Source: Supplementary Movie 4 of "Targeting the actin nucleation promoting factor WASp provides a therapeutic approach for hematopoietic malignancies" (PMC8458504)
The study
The authors work on WASp, a regulator of actin polymerization found only in blood-lineage cells. They used a computer screen to choose a small molecule, SMC #13, intended to bind WASp, and test what it does to malignant and healthy human blood cells.

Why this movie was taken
It is the treated half of a migration test; a separate movie shows vehicle (DMSO) cells. Primary non-Hodgkin's lymphoma cells from the blood of untreated marginal B-cell lymphoma patients were kept with 40 µM SMC #13 for 24 h, then plated on a coverslip coated with ICAM-1 and SDF-1α. Single panel, transmitted light (DIC), 20x objective, no fluorescent marker. Coloured spots and lines are overlays from automatic tracking (ImageJ TrackMate), each line the path of one cell; the meaning of the colours is not stated. One image every 5 s for 20 min; printed clock 00:00 to 20:00 (min:s). Printed scale bar 20 µm; the cells look small against it, so treat sizes with caution.

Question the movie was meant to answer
How do the treated cells move on this surface over 20 min, and how far does each go?

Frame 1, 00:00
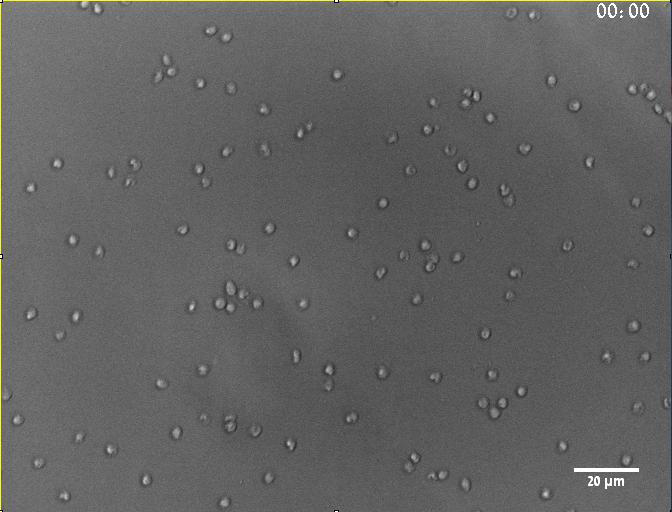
These are malignant B lymphocytes from a marginal-zone lymphoma patient, set on a surface that imitates the signals lymphocytes meet on vessel walls and in lymphoid tissue. In lymphocytes generally, SDF-1α acts through CXCR4 to activate the integrin LFA-1, which grips ICAM-1. The same signalling activates Rac and Cdc42. Cdc42 opens WASp, which switches on Arp2/3 to build the branched actin that helps push out protrusions, while myosin II pulls in the rear. Because the coating is probably uniform, it should promote wandering rather than travel in one direction. The experiment asks how far the cells can crawl after 24 h with a compound meant to bind WASp.

At the start, roughly a hundred cells lie scattered, singly or in small clusters. Most are compact and round to slightly oval, and a few are elongated or bumpy, but none shows a clear broad leading edge or long trailing uropod at this resolution. They are therefore mostly unpolarized, which could reflect impaired actin protrusion, recent plating, weak adhesion or poor health. One frame cannot separate these, nor show which cells are attached or alive. No tracks have been drawn yet, so motility is still unknown, and the vehicle cells needed for comparison are in another movie.

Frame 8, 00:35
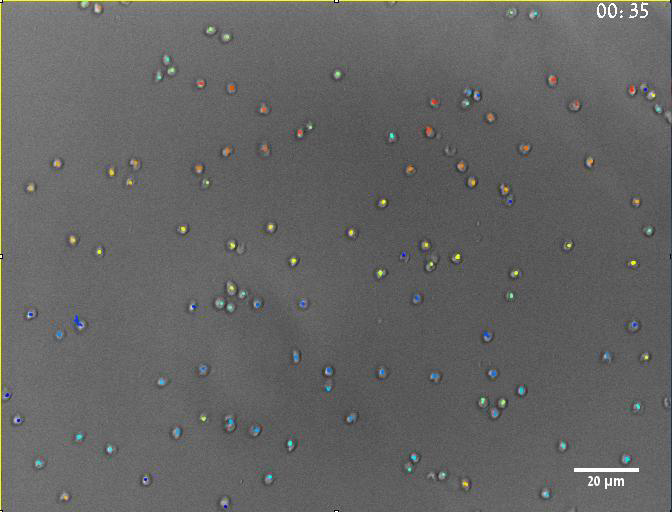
Nearly all the lymphoma cells stay where they were. Over these 35 s their tracks remain small marks within the cell bodies, and the clusters keep their arrangement. The cells also remain compact, with no clear front or uropod, so there is no sign that actin protrusion and rear contraction are being organised into steady crawling. Lymphocytes moving well on ICAM-1 in other studies cover several micrometres per minute, so an active population should already show some shifts of about half a cell diameter or more.

One cell toward the left moves most of its own diameter and leaves a short track. Its neighbours hold position, which argues against bulk flow or stage drift, but it could be crawling or just loosely attached and slipping.

The general stillness would fit impaired WASp–Arp2/3 protrusion, but also firm LFA-1 adhesion without polarization, slow onset after plating, naturally low motility or poor viability. The interval is too short to judge how far the cells will go.

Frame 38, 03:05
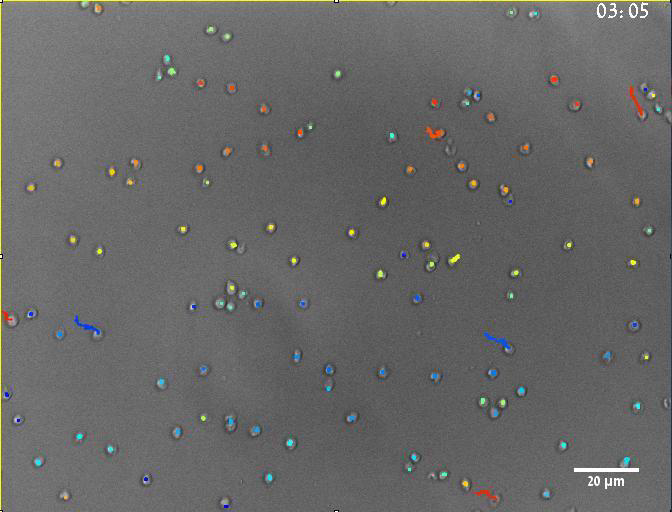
A small minority of the lymphoma cells have now started to travel, while nearly all the others stay put. About half a dozen of roughly a hundred have clear paths, including the early mover on the left, one that leaves its stationary neighbours near the upper right, and one entering at the left edge. Another turns up abruptly beside a resident near the bottom edge at about 00:55, not through a border, so it probably settled from the medium or slid off that neighbour. The farthest go about two to three cell diameters in 2.5 min, within the range of crawling lymphocytes elsewhere if these cells are of ordinary lymphocyte size.

Staggered starts and a turning path in the upper centre would fit crawling driven by residual WASp activity or other actin nucleators. However, most movers head toward the lower right, and a small faint body near mid-field, less than half as wide as a cell and probably debris or a fragment, travels about three cell diameters the same way. Weak flow or settling along a tilt carrying loosely held objects is therefore a serious alternative, and no leading edge is resolved. The still majority remains compatible with WASp impairment, firm adhesion or poor viability.

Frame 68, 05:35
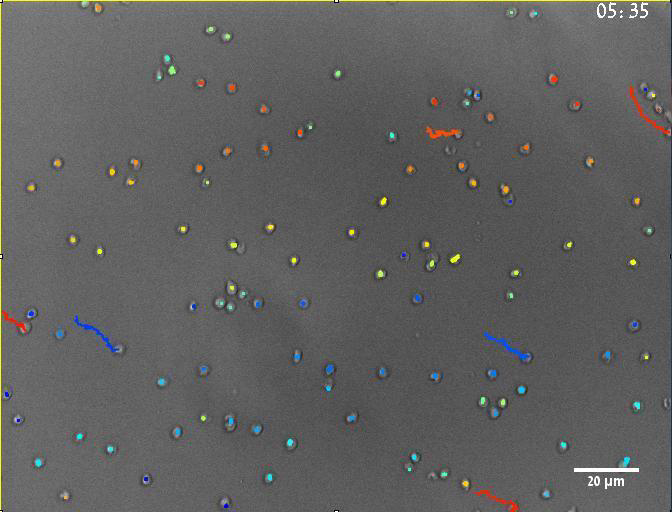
The population has settled into a split: the same half-dozen or so lymphoma cells keep travelling, while the rest hold position and no clear new mover joins them. That weakens slow onset after plating as the reason for the stillness, and fits cells that are anchored, unable to polarize or no longer viable.

The travellers advance steadily, covering roughly 1.5 to 3 cell diameters in 2.5 min, and the upper-right one reaches the field edge. They remain compact, without a resolved leading edge or uropod. Nearly all follow similar headings, and the upper-centre cell, which wandered earlier, now goes fairly straight the same general way. Independent crawling on a uniform coating should scatter directions, so I would now give passive drift of weakly attached cells more weight than before; a shared chemokine gradient is possible but less likely. The small faint body that had been travelling the same way comes to rest by about 04:00, so halting on this surface does not by itself require a living, crawling cell. The short lower-left path has stalled. Track length therefore may not measure WASp-driven crawling here.

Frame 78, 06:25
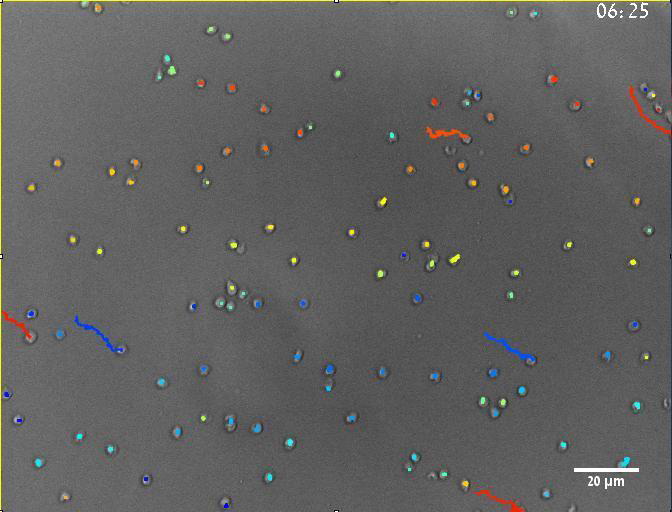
The few moving lymphoma cells are no longer keeping pace with each other, while the still majority remains in place and no clear new mover joins. Over 50 s, the left-edge cell and the upper-centre cell each advance about one cell diameter, the right-middle and bottom-edge cells go roughly half that or a little more as the latter slips across the border, and the early mover on the left slows to under half a diameter. The steady advance I described earlier therefore does not hold for every traveller.

Such differences are hard to explain by a uniform current alone. They fit crawling cells that pause, as lymphocytes often do when LFA-1 bonds at the rear fail to release or protrusion weakens, but loosely held cells that catch on ICAM-1 under weak drift would also move unevenly. Headings still favour the lower right, and the upper-centre cell now bends further that way, so drift remains plausible. The movers stay compact, without a resolved leading edge, leaving WASp's role in this movement undetermined.

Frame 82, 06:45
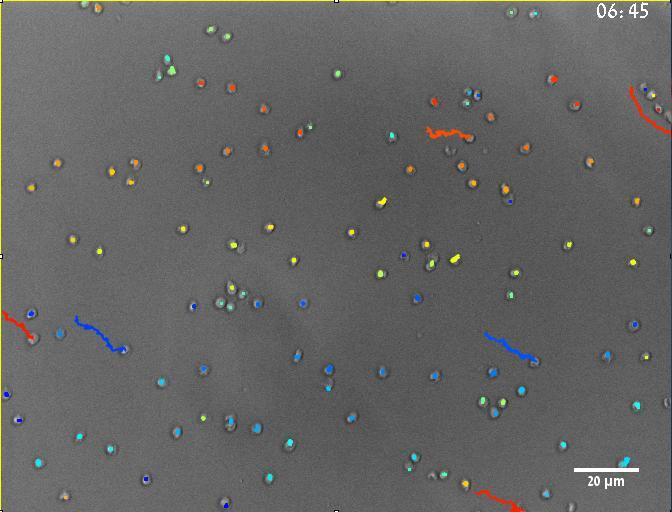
The few travelling lymphoma cells still within view mostly creep forward, while the rest of the population stays in place and no new mover joins. Over 20 s, the left-edge, upper-centre and right-middle cells each advance roughly a quarter to a third of a cell diameter. The early mover on the left shifts only about a tenth, barely beyond tracking jitter, so its slowing continues and pace still differs between cells.

A small, faint body just beyond the upper-centre cell, probably debris or a cell fragment, also shifts rightward by about a third of a cell diameter. If it is not cellular, something passive is being carried the same way, which favours weak flow moving poorly attached cells past neighbours held by LFA-1 or nonspecific adhesion. Pause-and-go crawling remains possible, but the compact movers show no resolved protrusion that would implicate WASp-driven actin.

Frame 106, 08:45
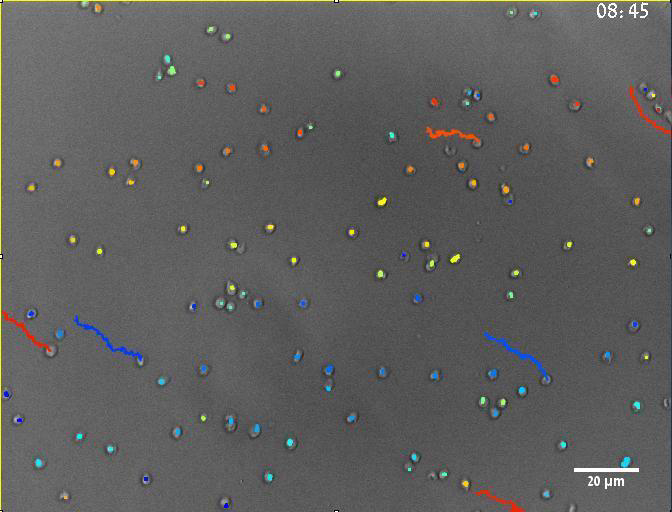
The lymphoma cells keep their split behaviour, and one mover parts company with the faint body beside it. Over two minutes, the left-edge, early-left and right-middle cells each advance nearly two cell diameters. The upper-centre cell barely moves for most of that time, then makes a short step near the end, for a net gain of under one diameter. The right-middle cell also bends more steeply downward, and the early-left cell's path turns down after a flat stretch.

The small faint body ahead of the upper-centre cell travels about two cell diameters toward the lower right, opening a gap of about three diameters while the cell waits. The body is therefore probably not tied to the cell, and it follows the heading the cells share, which supports passive transport. Separate pausing and turning would still fit crawling through intermittent protrusion and release of LFA-1 bonds, but snagging of some cells under weak drift explains them as well.

No clear new mover appears. Most cells are therefore persistently unable or unprompted to travel, compatible with WASp impairment but also with firm anchoring or poor viability.

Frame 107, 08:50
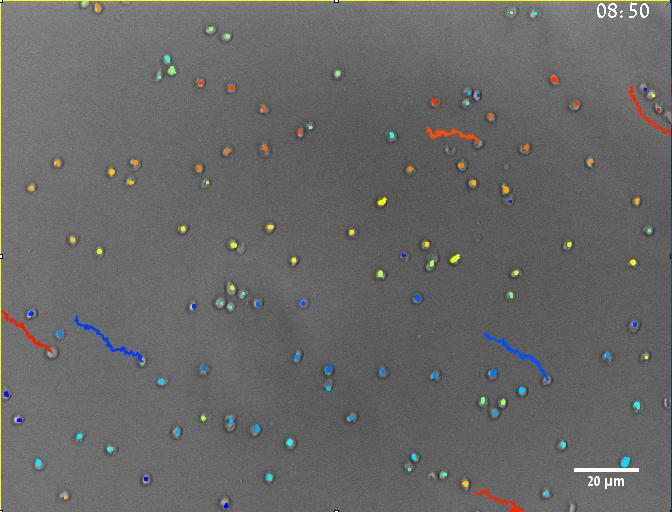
The lymphoma cells did not visibly change their behaviour over these 5 s: the still majority holds position and shape, and no new cell starts to travel. The left-edge, early-left, upper-centre and right-middle movers shift by at most a small fraction of a cell diameter, close to the tracking jitter seen in stationary cells. That is about what their earlier pace of roughly one diameter per minute predicts, so none has made a sudden jump of the kind expected if a loosely held cell broke free and was swept along.

So short an interval cannot separate slow crawling, with gradual turnover of LFA-1 bonds, from slow passive creep. It also cannot show whether the upper-centre cell has truly resumed moving after its long pause. No leading edge or uropod appears, so WASp's contribution remains unresolved.

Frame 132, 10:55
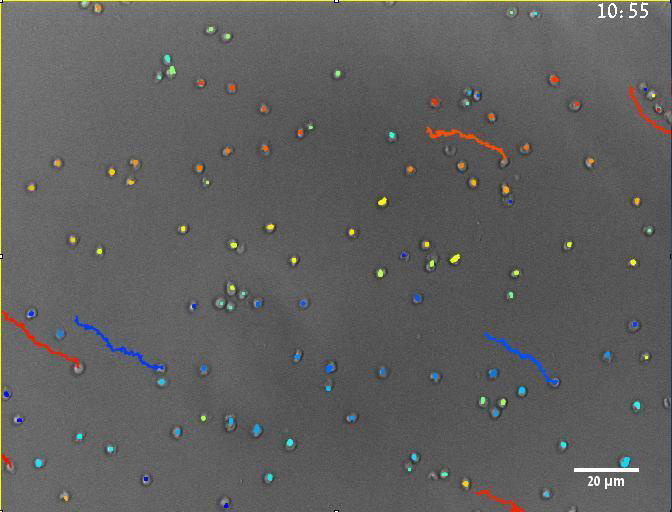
A few of the lymphoma cells keep travelling while the rest stay fixed, but the movers' speeds now diverge. The upper-centre cell has ended its long pause and advances about three cell diameters in two minutes, bending downward. The left-edge cell covers roughly two and a half. The early-left cell moves nearly two, slowing as it comes up beside a stationary neighbour, and the right-middle cell gains less than one and stops about halfway through. This stop-and-go fits intermittent protrusion with slow LFA-1 release, yet snagging under drift would look similar.

One further mover enters at the lower-left edge, again heading toward the lower right; it comes from outside the field, so no resident cell has been recruited. The faint body ahead of the upper-centre cell goes on the same way by only a little over one diameter, so the cell now closes much of the gap between them. Each has moved while the other lagged, which speaks against a physical link and keeps passive transport of separate objects plausible. The persistent still majority is compatible with WASp impairment but does not demonstrate it.

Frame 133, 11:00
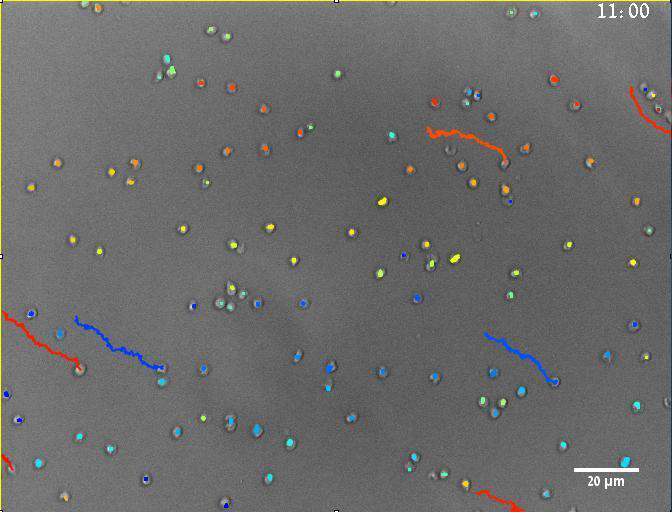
The lymphoma cells did not visibly change their behaviour over these 5 s: the still majority keeps its positions and compact shapes, and no resident cell starts to travel. The left-edge mover and the newcomer at the lower-left edge each creep perhaps a fifth of a cell diameter toward the lower right. The upper-centre cell, the early-left cell beside its stationary neighbour, and the right-middle cell barely shift, within tracking jitter.

The right-middle cell therefore remains paused, and the early-left cell may be held up by its neighbour or simply between steps; 5 s is too short to tell. The neighbour itself is not pushed along, so any contact is weak or the neighbour is well anchored. Slow steps in some movers while others rest fit either LFA-1-limited crawling or snagging under weak drift, and with no leading edge resolved, WASp's contribution stays open.

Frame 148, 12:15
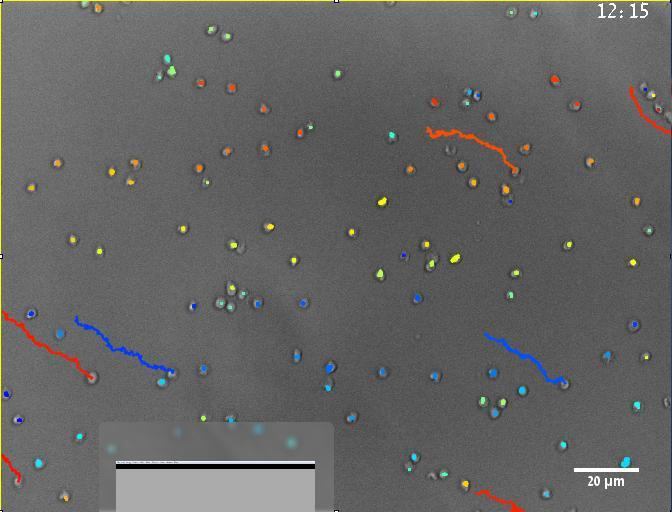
All five lymphoma cells still travelling within view advance by about the same amount, while the resident majority stays anchored. Over 75 s each gains roughly 1 to 1.5 cell diameters. The right-middle cell ends its pause and now heads more directly rightward, the upper-centre cell keeps bending downward, and the newcomer descends steeply.

The early-left cell barely moves at first, then slides past its stationary neighbour without dragging it. Any contact therefore only delayed it, and adhesion between them is weak compared with the neighbour's grip on the surface. The left-edge cell makes most of its gain earlier, so the steps are not synchronised, which fits independent cycles of protrusion and LFA-1 release. Still, similar net distances and shared headings leave weak drift with snagging plausible.

No new resident cell is recruited, though a software window hides some lower cells. Without resolved leading edges, the movers do not reveal whether WASp-driven actin is involved.

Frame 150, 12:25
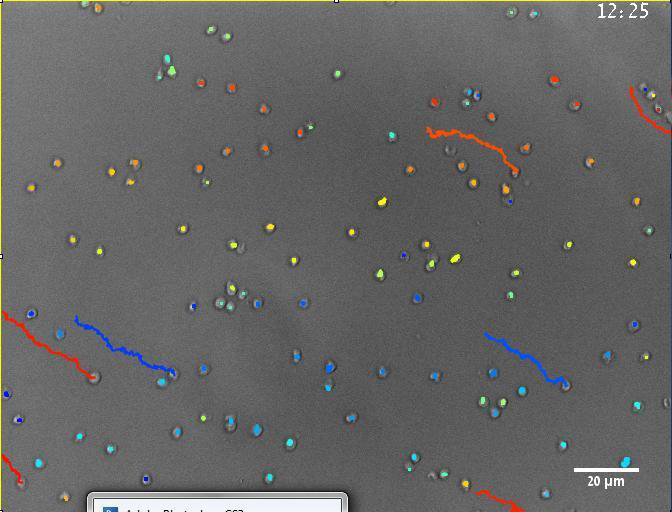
The lymphoma cells did not visibly change their behaviour over these 10 s: the residents hold position and shape, while the movers shift by about a quarter of a cell diameter at most. The left-edge cell and the lower-left newcomer make the clearest small steps, again toward the lower right. The early-left, upper-centre and right-middle cells move little beyond tracking jitter, and the early-left cell's anchored neighbour is still not pulled along.

The lower cells that the software window had hidden are mostly visible again, and they carry only spot-like tracks with no paths. No traveller was therefore missed among them, which supports the earlier reading that resident cells are not being recruited. Their stillness shows persistent lack of displacement, but not whether impaired WASp–Arp2/3 protrusion, firm LFA-1 anchoring or poor viability causes it. So short an interval also leaves slow crawling and passive creep unresolved.

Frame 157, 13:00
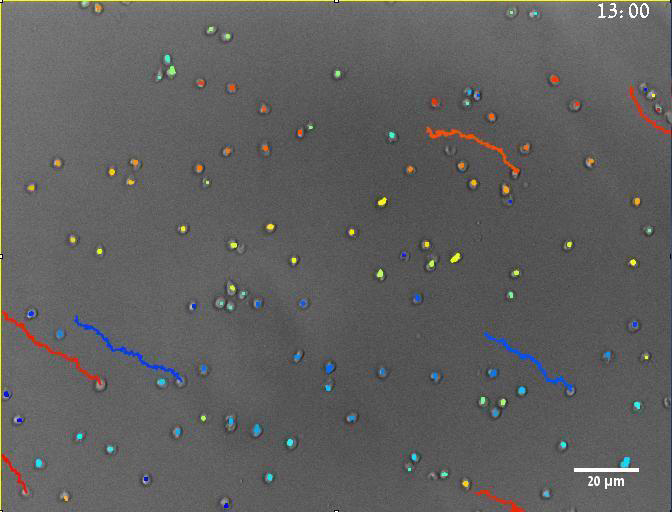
Four of the five travelling lymphoma cells step forward together while the upper-centre cell pauses again, and the residents stay anchored. Over 35 s the left-edge, early-left and lower-left cells each gain close to one cell diameter and the right-middle cell about two-thirds, somewhat faster than their earlier average. The early-left cell draws clear of its neighbour, which still does not follow, so any adhesion between them is weak.

The left-edge and early-left cells both angle more steeply downward, and the newcomer also keeps descending. Such similar courses in separate cells suggest a common external influence, probably weak flow or perhaps a shared cue, more readily than independent wandering. The upper-centre cell's pause shows that local grip also matters, whether slow LFA-1 release during crawling or snagging. The last cell uncovered at the lower edge has only a spot-like track, so no resident has been recruited. Still without a resolved leading edge, this movement cannot be assigned to WASp-driven actin.

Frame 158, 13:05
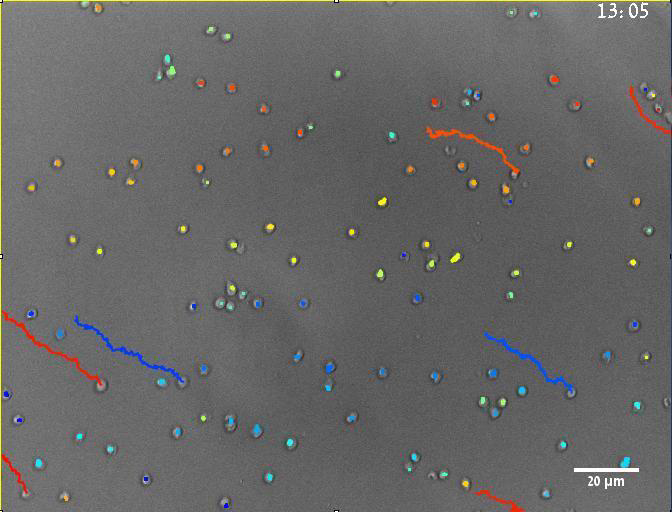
The lymphoma cells did not visibly change their behaviour over these 5 s: the residents hold position and shape, and no new cell starts to travel. The early-left and right-middle cells edge forward by roughly a fifth of a cell diameter, toward the lower right as before, while the left-edge, lower-left and upper-centre cells shift by no more than tracking jitter. The upper-centre cell therefore remains paused, and the joint advance of the other four has not visibly carried on in step.

The right-middle cell stays round as it moves, with no broad lamella or trailing uropod, and the residents around it do not shift at all. Its small step could be slow crawling on a protrusion too thin to resolve, limited by LFA-1 release, or passive creep of a weakly held cell. Five seconds cannot separate these, so WASp's contribution stays open.

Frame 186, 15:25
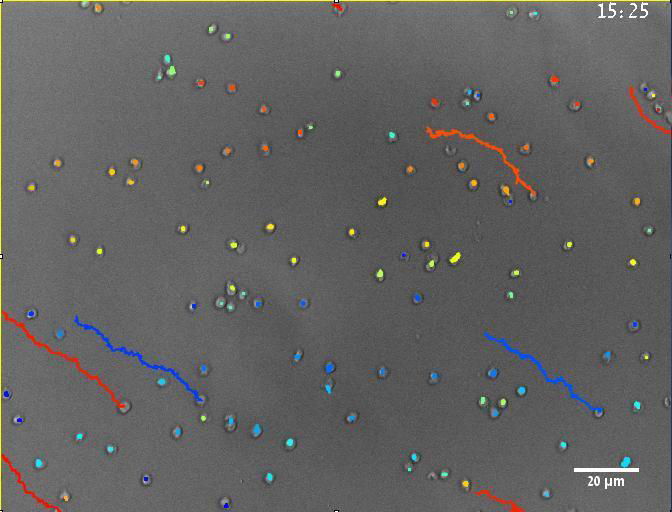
All five travelling lymphoma cells cover ground again while the residents stay anchored. Over 140 s the left-edge and right-middle cells each gain about three cell diameters, the early-left and upper-centre cells a little over two, and the lower-left one leaves the field. Another cell appears at the top edge, apparently from outside, so still no resident has been recruited.

The upper-centre cell ends its pause, moves down alongside a stationary neighbour, then veers away toward the lower right without dragging it. This local detour fits either crawling past an obstacle or being deflected by it. The faint body ahead of this cell also advances a little over two cell diameters along the same general course. The gap between them has ranged from about three diameters at 08:00 to about one at 12:15, so it is unlikely to be a linked fragment or a hidden extension of the cell. A small separate body covering as much ground as the cells is better explained by transport than by cell motility.

Shared headings add to the case for drift, and the compact movers show no clear leading edge, so WASp-driven actin remains untested here.

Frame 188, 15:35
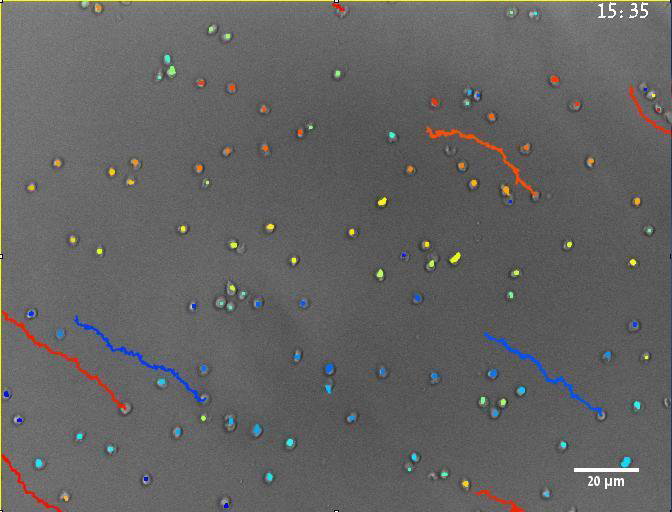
The travelling lymphoma cells creep on, with no detectable change in the anchored majority. Over 10 s, the left-edge, early-left, upper-centre and right-middle cells each shift roughly a fifth to a third of a cell diameter toward the right or lower right. These steps are only a little above tracking jitter, so they do not establish a change in pace. The upper-centre cell keeps going after clearing its anchored neighbour. The faint body ahead of it stays at about the same distance for these few seconds, too briefly to suggest a link given how far the two drifted apart before.

The cell at the top edge also edges inward toward the lower right. Its heading matches that of movers far across the field, which modestly favours a shared influence, probably weak flow or less likely a chemokine gradient, over independent wandering. Slow LFA-1-limited crawling remains possible, but the movers stay compact without a resolved leading edge, so WASp's contribution is still undetermined.

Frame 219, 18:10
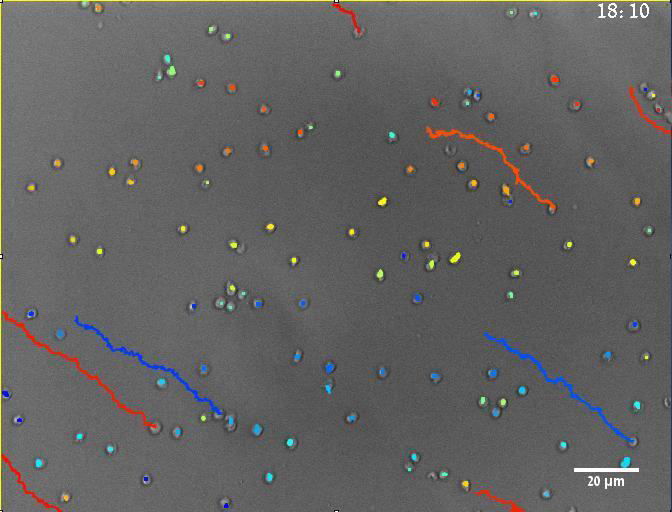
The five travelling lymphoma cells keep moving toward the lower right, and no resident is recruited. Over 155 s the right-middle cell gains almost four cell diameters, quickening near the end. The left-edge cell gains about three, mostly early, the top-edge arrival about two and a half on a steeper course, and the upper-centre and early-left cells about two each. The early-left cell slows as it comes close to another stationary neighbour, which does not move.

Small faint bodies go the same way: the one ahead of the upper-centre cell gains over two diameters, and another enters at the upper-left border and covers about three in under two minutes. If these are debris, which their size suggests, they are being carried, and probably so are many of the cells. The left-edge, early-left and right-middle cells have also built nearly parallel paths of similar length, roughly 15 to 17 diameters, despite different pauses, where independent crawling on a uniform coating should scatter more.

Unequal short-term pace still shows local grip matters, through LFA-1 bonds or snagging. Shared-cue crawling remains possible, but the compact movers show no resolved leading edge to implicate WASp-driven actin.

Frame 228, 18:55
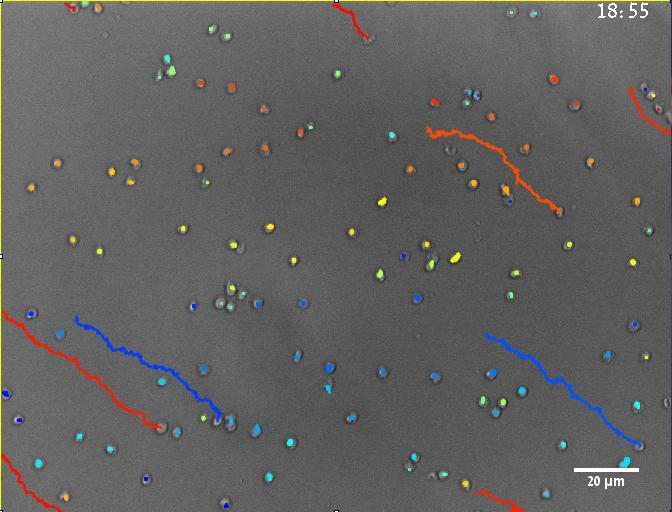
The travelling lymphoma cells keep creeping while the resident majority stays anchored and compact. Over 45 s the left-edge, upper-centre and right-middle cells each gain roughly two-thirds to three-quarters of a cell diameter, and the top-edge arrival about one. Another mover appears at the upper-left border with a short path, apparently from outside, so once more no resident has been recruited.

The early-left cell changes course as it reaches its stationary neighbour, turning almost straight down along the neighbour's side without displacing it. The upper-centre cell made a similar detour earlier, and either crawling around an obstacle or deflection by it would explain both.

A small, faint body near the upper-left border also shifts about one cell diameter downward and slightly right. If it is debris rather than a cell, it adds modest support for weak flow, as do the similar steps of separate movers. No leading edge or uropod is resolved, so the movement cannot yet be credited to WASp-driven actin.

